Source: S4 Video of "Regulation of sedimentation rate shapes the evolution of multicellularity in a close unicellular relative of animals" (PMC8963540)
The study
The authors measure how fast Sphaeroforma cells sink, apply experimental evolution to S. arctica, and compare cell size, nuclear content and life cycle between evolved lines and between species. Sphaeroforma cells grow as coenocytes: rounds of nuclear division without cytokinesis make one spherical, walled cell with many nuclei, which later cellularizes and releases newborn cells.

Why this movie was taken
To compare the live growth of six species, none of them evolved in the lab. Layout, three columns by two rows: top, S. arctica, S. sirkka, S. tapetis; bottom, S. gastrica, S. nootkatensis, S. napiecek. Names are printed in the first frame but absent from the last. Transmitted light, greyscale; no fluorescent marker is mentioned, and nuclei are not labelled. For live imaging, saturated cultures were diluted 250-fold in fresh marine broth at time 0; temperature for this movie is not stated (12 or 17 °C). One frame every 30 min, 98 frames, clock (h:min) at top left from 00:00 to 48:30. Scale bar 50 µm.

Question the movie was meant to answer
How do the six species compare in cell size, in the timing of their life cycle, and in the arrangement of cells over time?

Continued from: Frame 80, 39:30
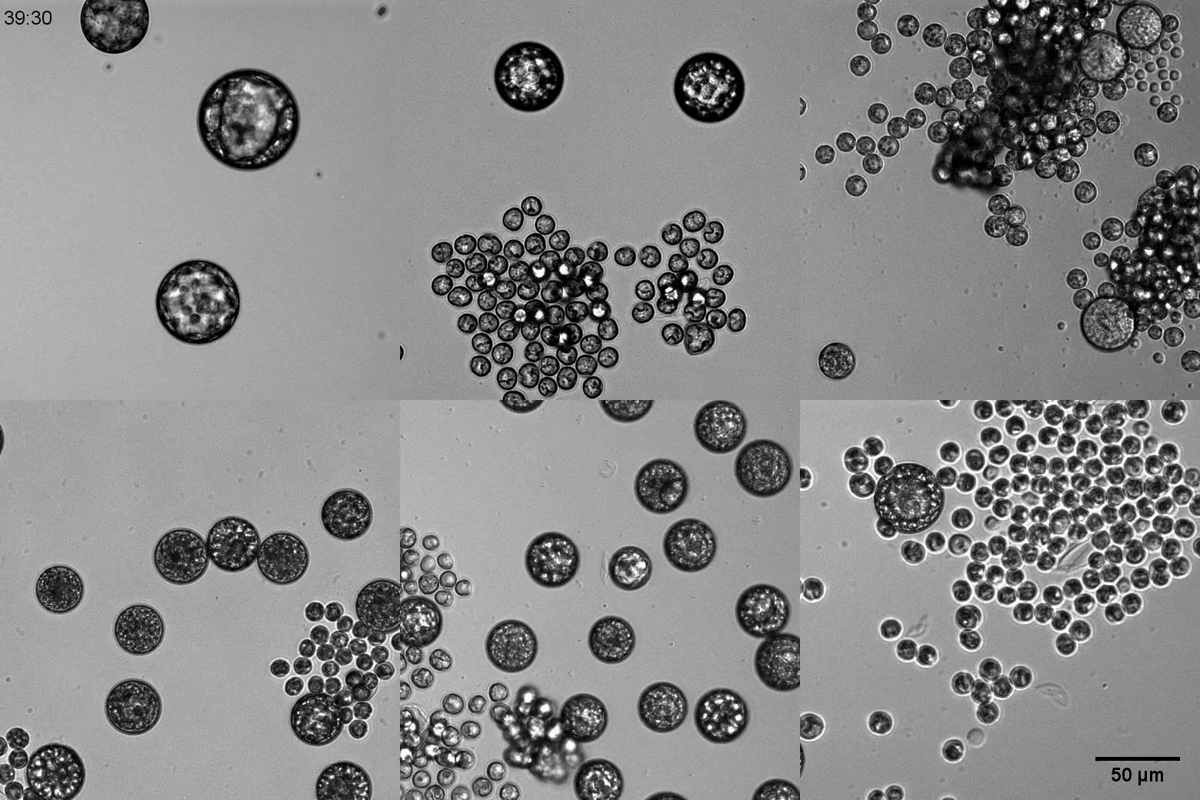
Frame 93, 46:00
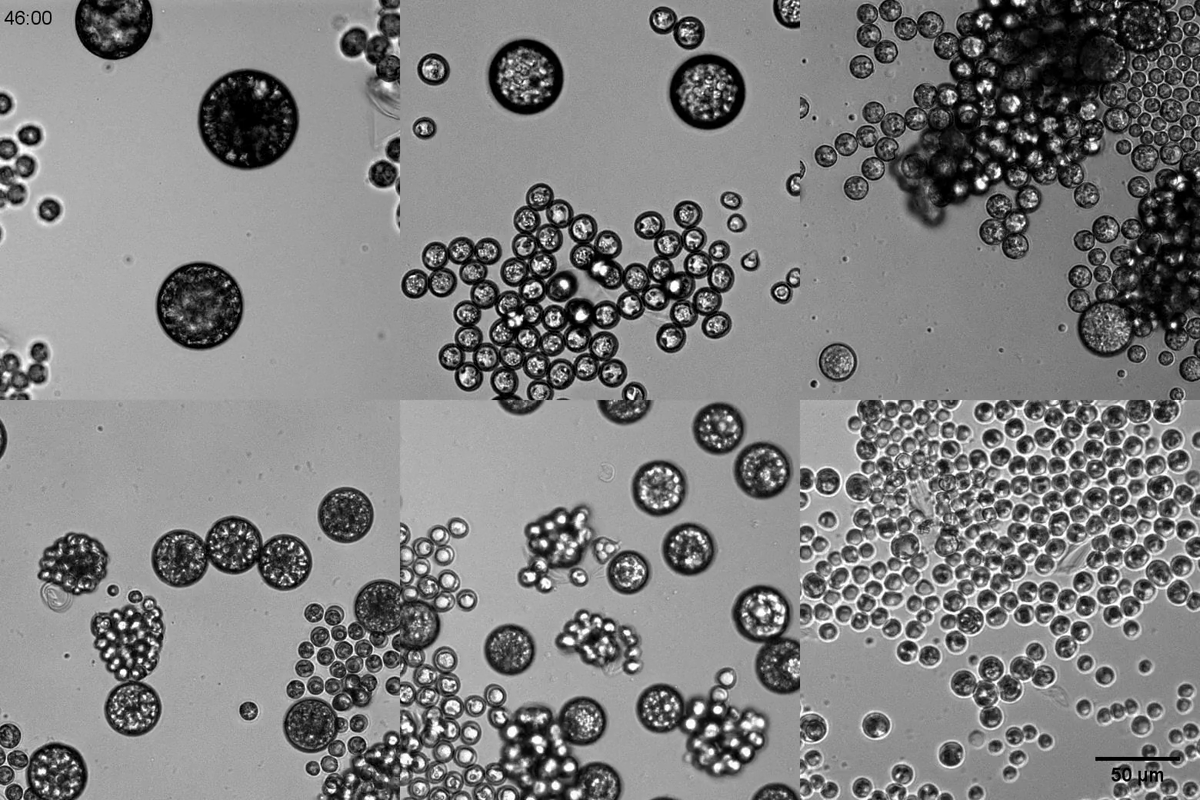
Release now spreads through S. gastrica and S. nootkatensis. In S. gastrica, a granular coenocyte of about 33 µm bursts by 40:00, and two of about 30–31 µm burst together by 44:30, one leaving an empty wall beside its daughters. In both species, fine granules give way to coarse, bright bodies before release, probably individual cells rounding up as partitioning finishes. One such S. nootkatensis cell bursts by 43:00 and two more by 46:00, though this stage lasts about six hours in one and about three in another. Daughters of both species emerge as compact clumps.

The remaining S. napiecek coenocyte bursts by 43:30 near 42 µm, and its daughters mostly spread as a sheet among older siblings.

Both fully visible S. arctica coenocytes have nearly stopped growing, at about 52 and 60 µm. The larger darkens from the periphery inward after 42:00 until it is almost opaque at 45:30; by 46:00 short bright streaks stand radially beneath its wall. Other work on S. arctica describes the same advancing dark front, which ends in an abrupt internal change as membranes finish partitioning the cell [PMC6855841]. Small cells and a torn wall appear at the field edge by 42:00, so a neighbour has already released.

The two large S. sirkka coenocytes reach about 45 µm intact. The two upper S. tapetis mosaic cells darken one after the other after 41:30, while small newborns multiply beside them, probably from both. The lower mosaic cell stays pale and intact.

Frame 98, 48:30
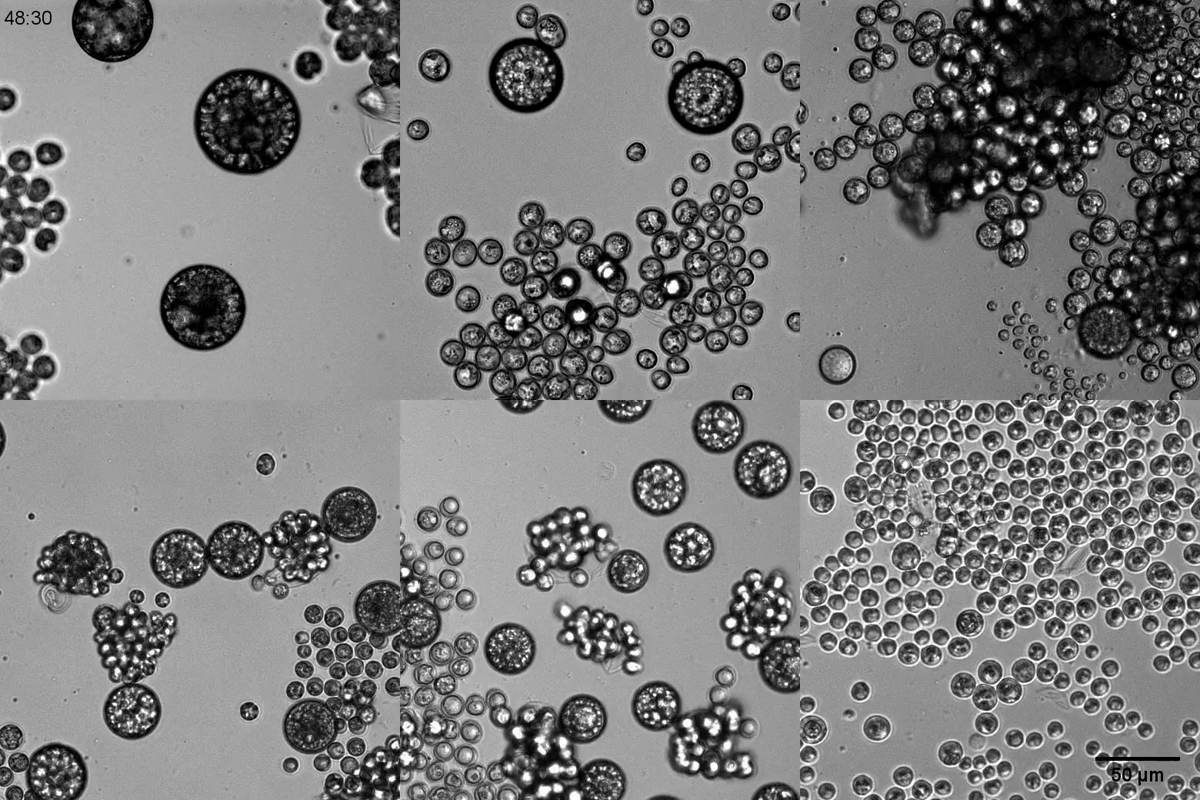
S. gastrica and S. nootkatensis keep releasing daughters one coenocyte at a time. The end cell of the S. gastrica chain becomes a compact clump between 47:00 and 47:30, and a coarse-bodied S. nootkatensis cell does so by 47:00, while touching neighbours stay intact.

In the largest S. arctica coenocyte, about 61–63 µm, the radial streaks beneath the wall brighten into wedges by 47:00, and bright patches return toward its centre. This fits membranes partitioning the cortex from outside inward, as other work describes [PMC6855841], but vacuole rearrangement is possible. The smaller one, about 51 µm, turns dark at its centre by 48:30, following some hours behind.

The large S. sirkka coenocytes stall near 45 µm, while smaller newborns drift in, probably from a release outside the field.

In S. tapetis, the lower mosaic cell darkens steadily from 46:00, and by 47:00 dozens of newborns about 6 µm across lie in a fan beside it while it stays spherical. Other coenocytes here also shed small newborns and darkened without collapsing, so a partial early release is more likely than arrival from beyond the edge.

S. napiecek's newborns keep growing as a loose sheet. Overall, S. arctica grows largest and its coenocytes in view are unreleased, whereas S. gastrica and S. nootkatensis release at about 23–35 µm, with wide variation within species.

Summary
Each Sphaeroforma cell grows as a walled coenocyte, then partitions into many cells and releases them. Small cells in all six species enlarged visibly by 07:00, without dividing. Many cells later stopped enlarging, and their bright compartments, probably vacuoles, gave way to fine granules or a mosaic. Bursts followed in several such cells, so this texture probably marks cellularization.

The largest S. tapetis coenocyte, already about 30 µm at dilution, probably shed a first small batch of newborns at 17:30–18:00 and burst between 23:00 and 23:30. S. napiecek burst at 28:00–28:30 and again by 43:30; S. gastrica at 29:00–29:30, by 40:00 and repeatedly from 44:30. S. sirkka cells burst by 34:00 and 35:30, and S. nootkatensis cells from 35:00 onward. The fully visible S. arctica coenocytes remained intact, though small cells and a torn wall at the field edge by 42:00 show that a neighbour had released. From 46:00 the largest showed radial streaks beneath its wall, following an inward-moving dark front, consistent with membrane ingrowth [PMC6855841]. Newborns of several species resumed growth within hours.

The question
The movie answers partly. Size is clearest: by 48:30 S. arctica reached about 61–63 µm and S. sirkka about 45, and S. napiecek burst at 40–42 µm, whereas S. nootkatensis stayed near 32–35 and S. gastrica released at 23–33 µm. Timing is only approximate, because starting sizes differed, few cells were followed, temperature is unstated and some coenocytes never finished; S. arctica is the only species with no burst in view. Arrangement differed: S. napiecek newborns spread as a sheet (29:00 onward), S. tapetis formed lasting heaps (23:30 onward), S. sirkka spread partly, and S. gastrica and S. nootkatensis emerged as compact clumps, though the first S. gastrica brood later loosened. S. arctica's release lies outside this field; in the paper's S2 movie, daughters of the unevolved line spread as a loose sheet. Sinking was not measured.

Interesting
First, daughter number scales with mother size more than daughter size does: newborns measured roughly 6–12 µm across species, but a 23 µm S. gastrica cell gave about 30 and a 40 µm S. napiecek cell over 100. Cytoplasm per daughter may be set by nuclear number, with larger mothers making more daughters. I am moderately sure of the pattern, not the cause. Labelled nuclei and three-dimensional counts per mother would test it.

Second, touching coenocytes release independently, and in S. sirkka a roughly 31 µm cell burst while neighbours passed 40 µm. Release probably follows an internal clock or nuclear count rather than contact or size alone; in S. arctica, nuclear cycles are known to keep time independently of cell volume [PMC6013282]. I am fairly sure contact is insufficient; tracking nuclear cycles in isolated and touching cells would test the rest.

Third, S. tapetis seems to release in two steps. In several pale mosaic cells, a few dozen newborns of about 6 µm appeared alongside while the mother stayed spherical and darkened; the largest such mother then burst about six hours later into daughters of about 8 µm. No comparable early batch was seen in the other species. Wall opening may be regulated separately from partitioning, giving one population both dispersed and clumped offspring. I am fairly sure of the association, less sure that the first batch comes from that mother; membrane and wall dyes with three-dimensional imaging would show it leaving.

